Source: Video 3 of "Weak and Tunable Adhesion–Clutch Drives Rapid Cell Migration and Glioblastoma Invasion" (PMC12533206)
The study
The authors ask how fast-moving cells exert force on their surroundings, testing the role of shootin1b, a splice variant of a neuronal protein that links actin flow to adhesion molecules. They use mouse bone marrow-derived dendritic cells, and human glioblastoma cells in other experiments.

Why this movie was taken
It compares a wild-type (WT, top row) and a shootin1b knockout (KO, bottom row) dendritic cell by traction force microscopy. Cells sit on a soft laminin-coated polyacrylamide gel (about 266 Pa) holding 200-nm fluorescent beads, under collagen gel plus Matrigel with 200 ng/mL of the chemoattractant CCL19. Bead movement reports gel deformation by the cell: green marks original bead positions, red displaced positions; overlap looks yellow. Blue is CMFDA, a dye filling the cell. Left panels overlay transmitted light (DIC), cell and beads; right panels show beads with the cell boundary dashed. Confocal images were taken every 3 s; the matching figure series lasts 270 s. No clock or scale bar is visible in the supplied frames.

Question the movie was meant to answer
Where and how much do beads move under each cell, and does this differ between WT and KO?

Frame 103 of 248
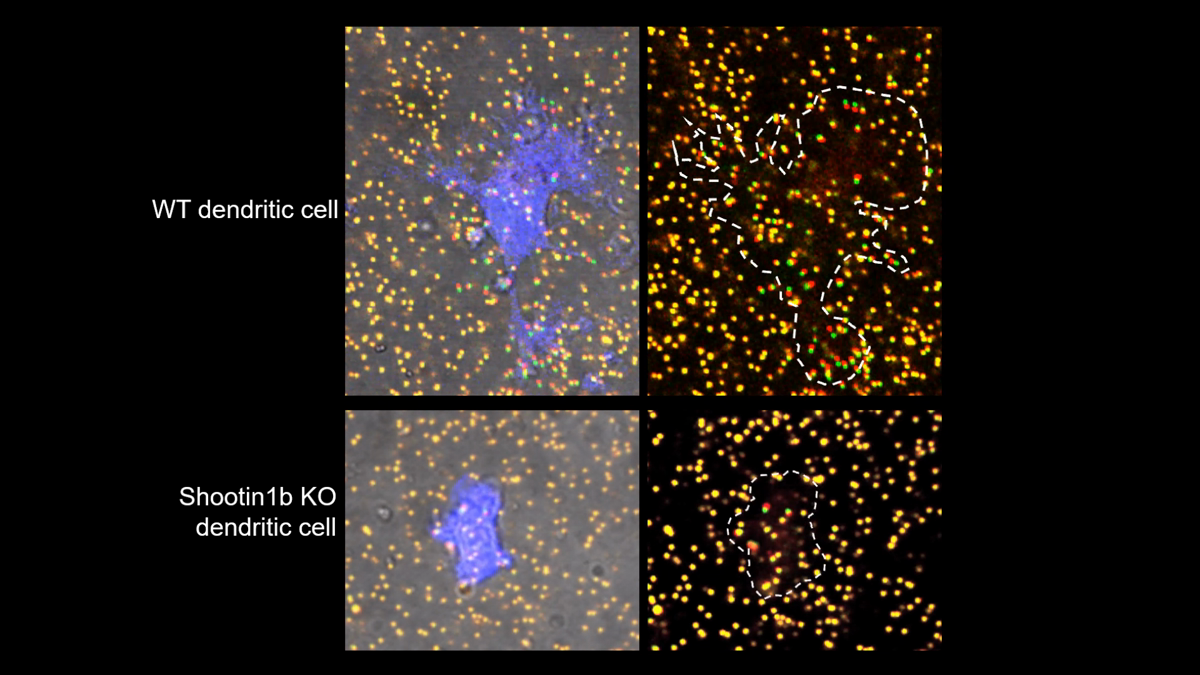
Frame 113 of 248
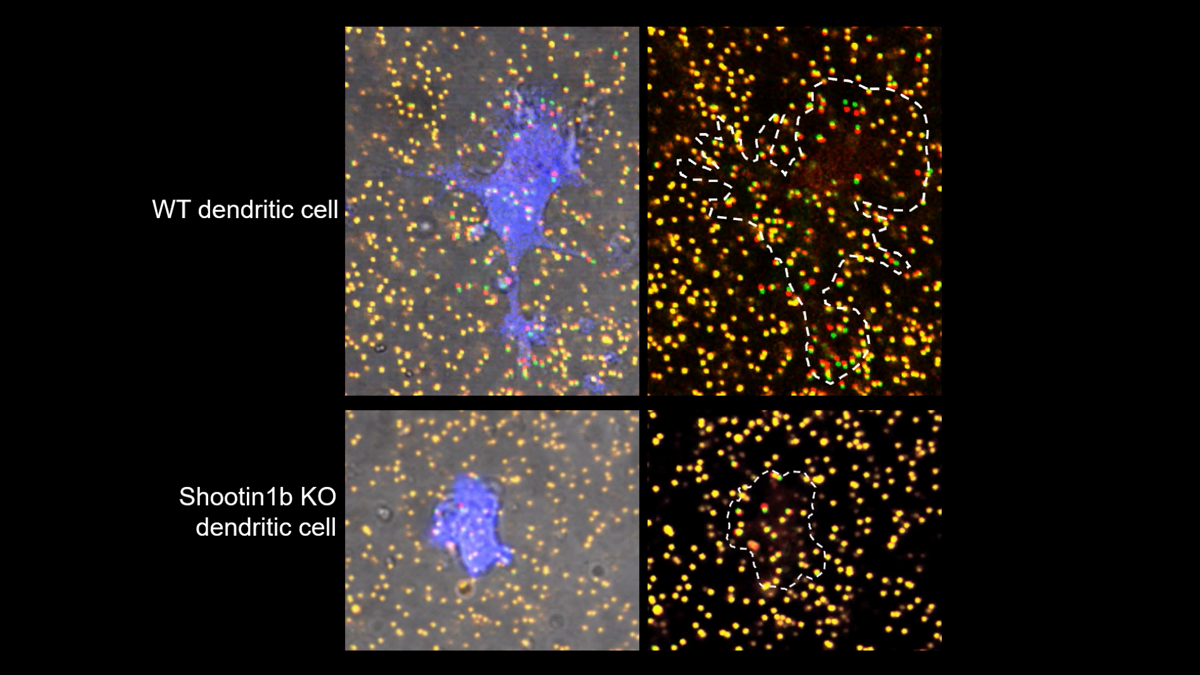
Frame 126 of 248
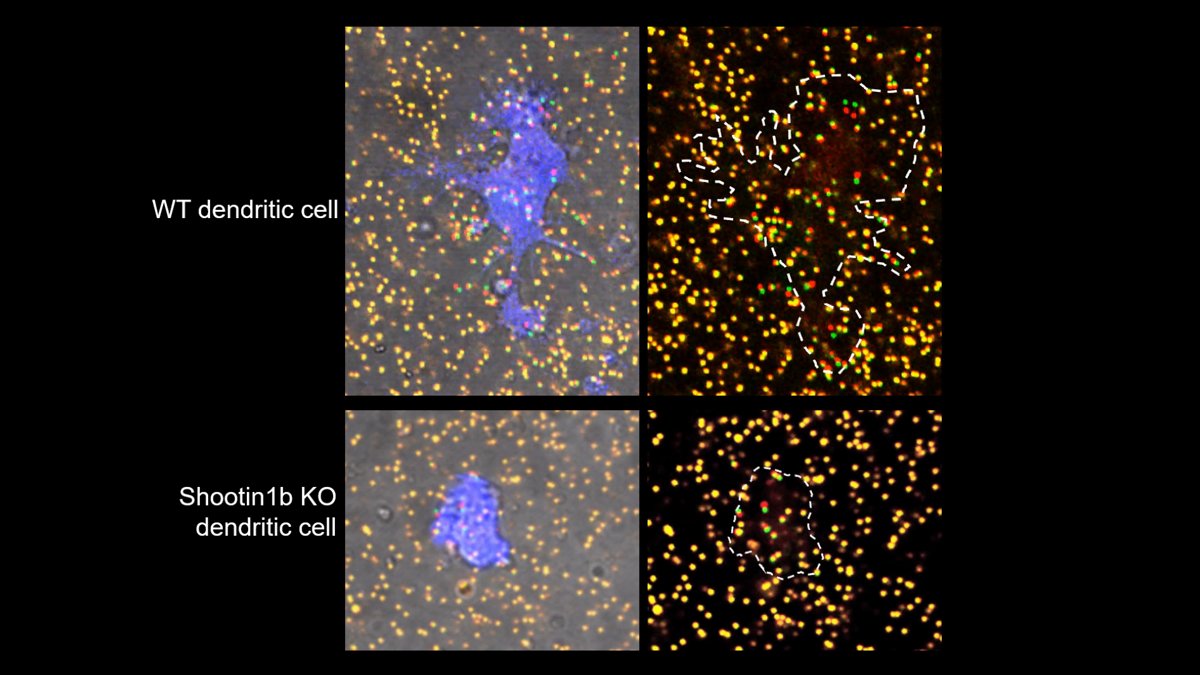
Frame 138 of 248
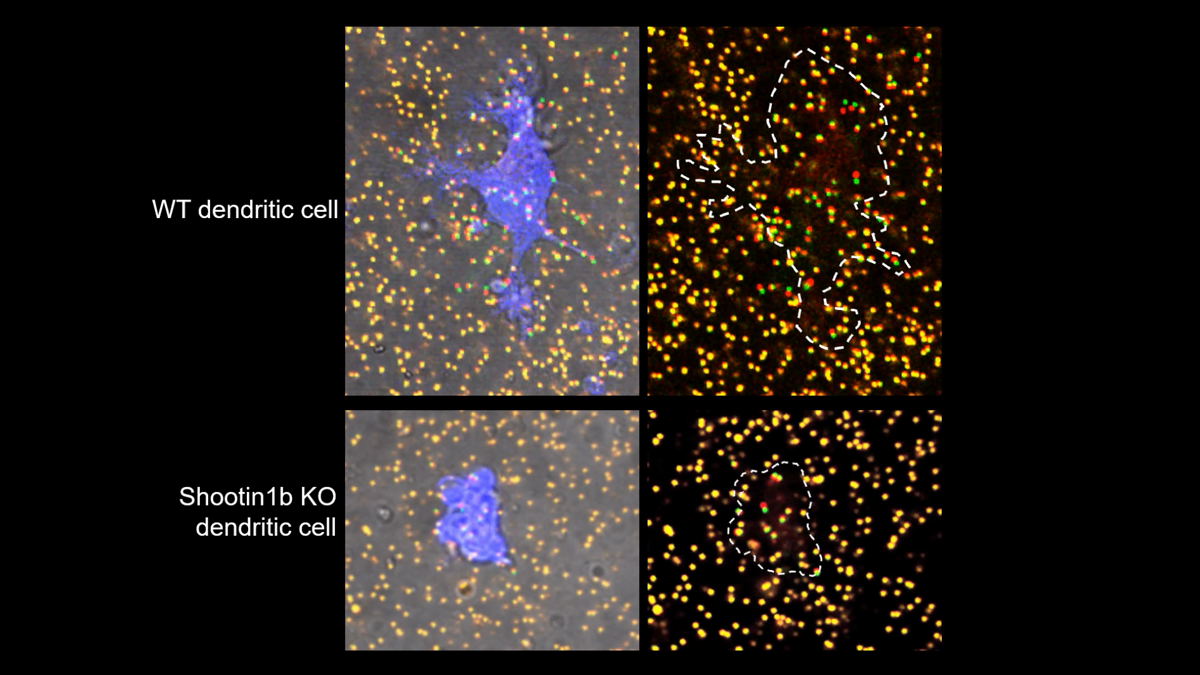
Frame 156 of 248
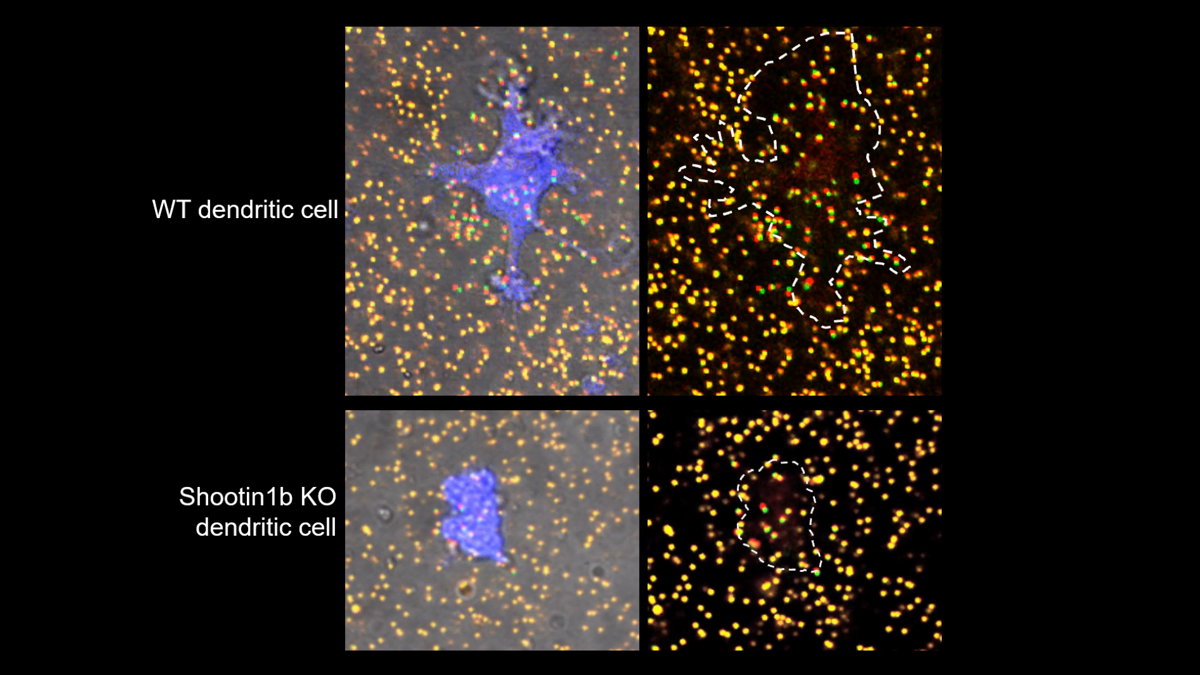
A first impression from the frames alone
The growing rear bead cluster surrounds a refractile remnant left by the body. Small refractile bumps sit on the lower-left body edge in the early images. As the body moves off, at least one refractile body appears to stay on the gel, clearly outside the dye by about frames 97-131. The beads that later separate most at the rear lie around it, displaced toward the cell front, and this strain grows. The summary reports the strain but not the remnant. Inference: the remnant may mark membrane still connected to the cell by thin material and still pulled. If it were fully detached, the strain must instead spread through the gel from the body. Migrating cells can leave fibres and vesicle-like remnants, but whether this is one is a guess.

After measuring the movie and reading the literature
Gel stays pulled after shiny body leaves
In one dendritic cell the soft gel beside the old rear flank stays pulled toward the front even after the small shiny body there has slid off with the cell, so that body cannot be what holds the strain, but what does hold it is not settled.

The first reader saw beads beside a dendritic cell's old rear flank spread apart around a shiny body left on the gel, and asked whether that remnant was still being pulled. All that follows rests on one wild-type cell; Video 1 shows the same cell again.

Two tests the idea needs cannot be run here: there is no membrane dye or z-stack, and no tether was cut. A third went against my own first answer. If the strain were simply passed through the gel from the dyed cell, the other beads should predict this patch. They do not: predicted forward shifts are 0.6-0.8 px, observed 1.5-2.7 px. The opposite flank is predicted well when force is allowed anywhere inside the drawn outline; the patch still is not.

What is seen is this. The patch moves toward the front, from about zero before frame 100 to 2.4 px (about 0.3 um) at frames 162-175, and then holds near 2.2 px. The reference beads do not drift. Three refractile objects lie nearby. The bump at the patch contains dye, slides along with the body and is gone by about frame 162, while the beads stay displaced. A rounder body does persist, but lower down, on the still-connected tail and inside the authors' outline, where their arrows already show forward pull. A fixed bright spot to the left is probably debris.

So the visible remnant does not explain the growing patch. The idea of thin material still pulling survives in weaker form. About half of the patch beads lie inside the outline at frame 147 (5 of 10) and 172 (4 of 9), one of seven at 198, and the estimated force there is above that of the opposite flank in all three windows. But single background points reach or exceed similar values at 172 and 198, one weaker-smoothing fit nearly explains frame 147, and nothing is visible there in late transmitted light. With 7-10 usable beads, ambiguous matches and a persistent leftward offset, measurement error remains a serious rival. The close match with other rear beads is a slow shared trend only.

In the one independent control, a cell leaves a dyed speck; 5-6 nearby beads show no shared pull toward the cell, though one moves more than 90% of its neighbours, sideways and rearward.

The source reports trailing centripetal forces and pictures the patch in Figure 1B, without mentioning remnants in the passages searched. The Fig S3 image could not be opened; its legend and movie were. Dendritic cells can leave attached membrane patches (PMC10200693), but none is shown here.

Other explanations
Probabilities with the best explanation sum to 100%.
Local excess inflated by measurement (wrong bead matches, bead depth, residual gel strain, reference not force-free): about 30%. For: only 7-10 beads, scattered vectors; lower-left beads keep a leftward offset of 1-2 px from start to end; how original positions were obtained is not stated in the Methods passage read. Against: patch dy was near zero early; two tracking methods give the same trend.
Elastic spread only, from body, arm and tail: about 20%. For: patch tracks beads under the rear (r=0.93) and opposite flank (r=0.83). Against: these are shared slow trends, since short-step correlations are 0.26 and 0.06; held-out prediction fails. Fall-off with distance is smooth at 147 and nearly so at 198 but not at 172 (1.64 at 0-10 px, 1.91 at 10-20).
Visible remnant holds the growing patch (first reader): about 5%. R1 goes and the strain stays; R2 is too low.
Separate point, not exclusive: R2 is connected by the tail and the gel there is pulled forward, as the authors' arrows show. This part of the first reading is supported, about 80%.
The first reader's alternative, that strain must spread from the body if no tether exists, is not favoured by a check.

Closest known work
Nearest: PMC12533206 (source, opened). Same cell, same beads, trailing centripetal forces reported. Left over: the patch persists after R1 leaves, is mostly outside the outline at the end, and exceeds what the outlined cell predicts; one cell, cause unknown.
PMC10200693 (opened, passages): dendritic cells leave integrin-rich ESCRT membrane patches tightly attached to the support. Same cell class and a possible kind of attachment; no gel strain in the passages read, and none of its markers here.
PMC11473597 (opened, passages): migrasomes on retraction fibres. R2 is only a similar shape; no marker.
PMC5674152 and PMC13335583 (abstract openings only): integrin/ECM in migrasome formation; viscoelastic traction analysis and stress-free reference.

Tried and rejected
Elastic spread as a sufficient explanation: preferred first, then demoted after held-out tests with dye-, outline- and everywhere-allowed forces (earlier version). Automatic tracking of R1 and R2: failed. First nearest-neighbour bead matching: replaced by temporal linking. Haze test of the reference image: indecisive. Single-bead Video 4 test: widened to 5-6 beads at frames 150 and 185, no coherent pull but one bead moves above the 90th percentile.

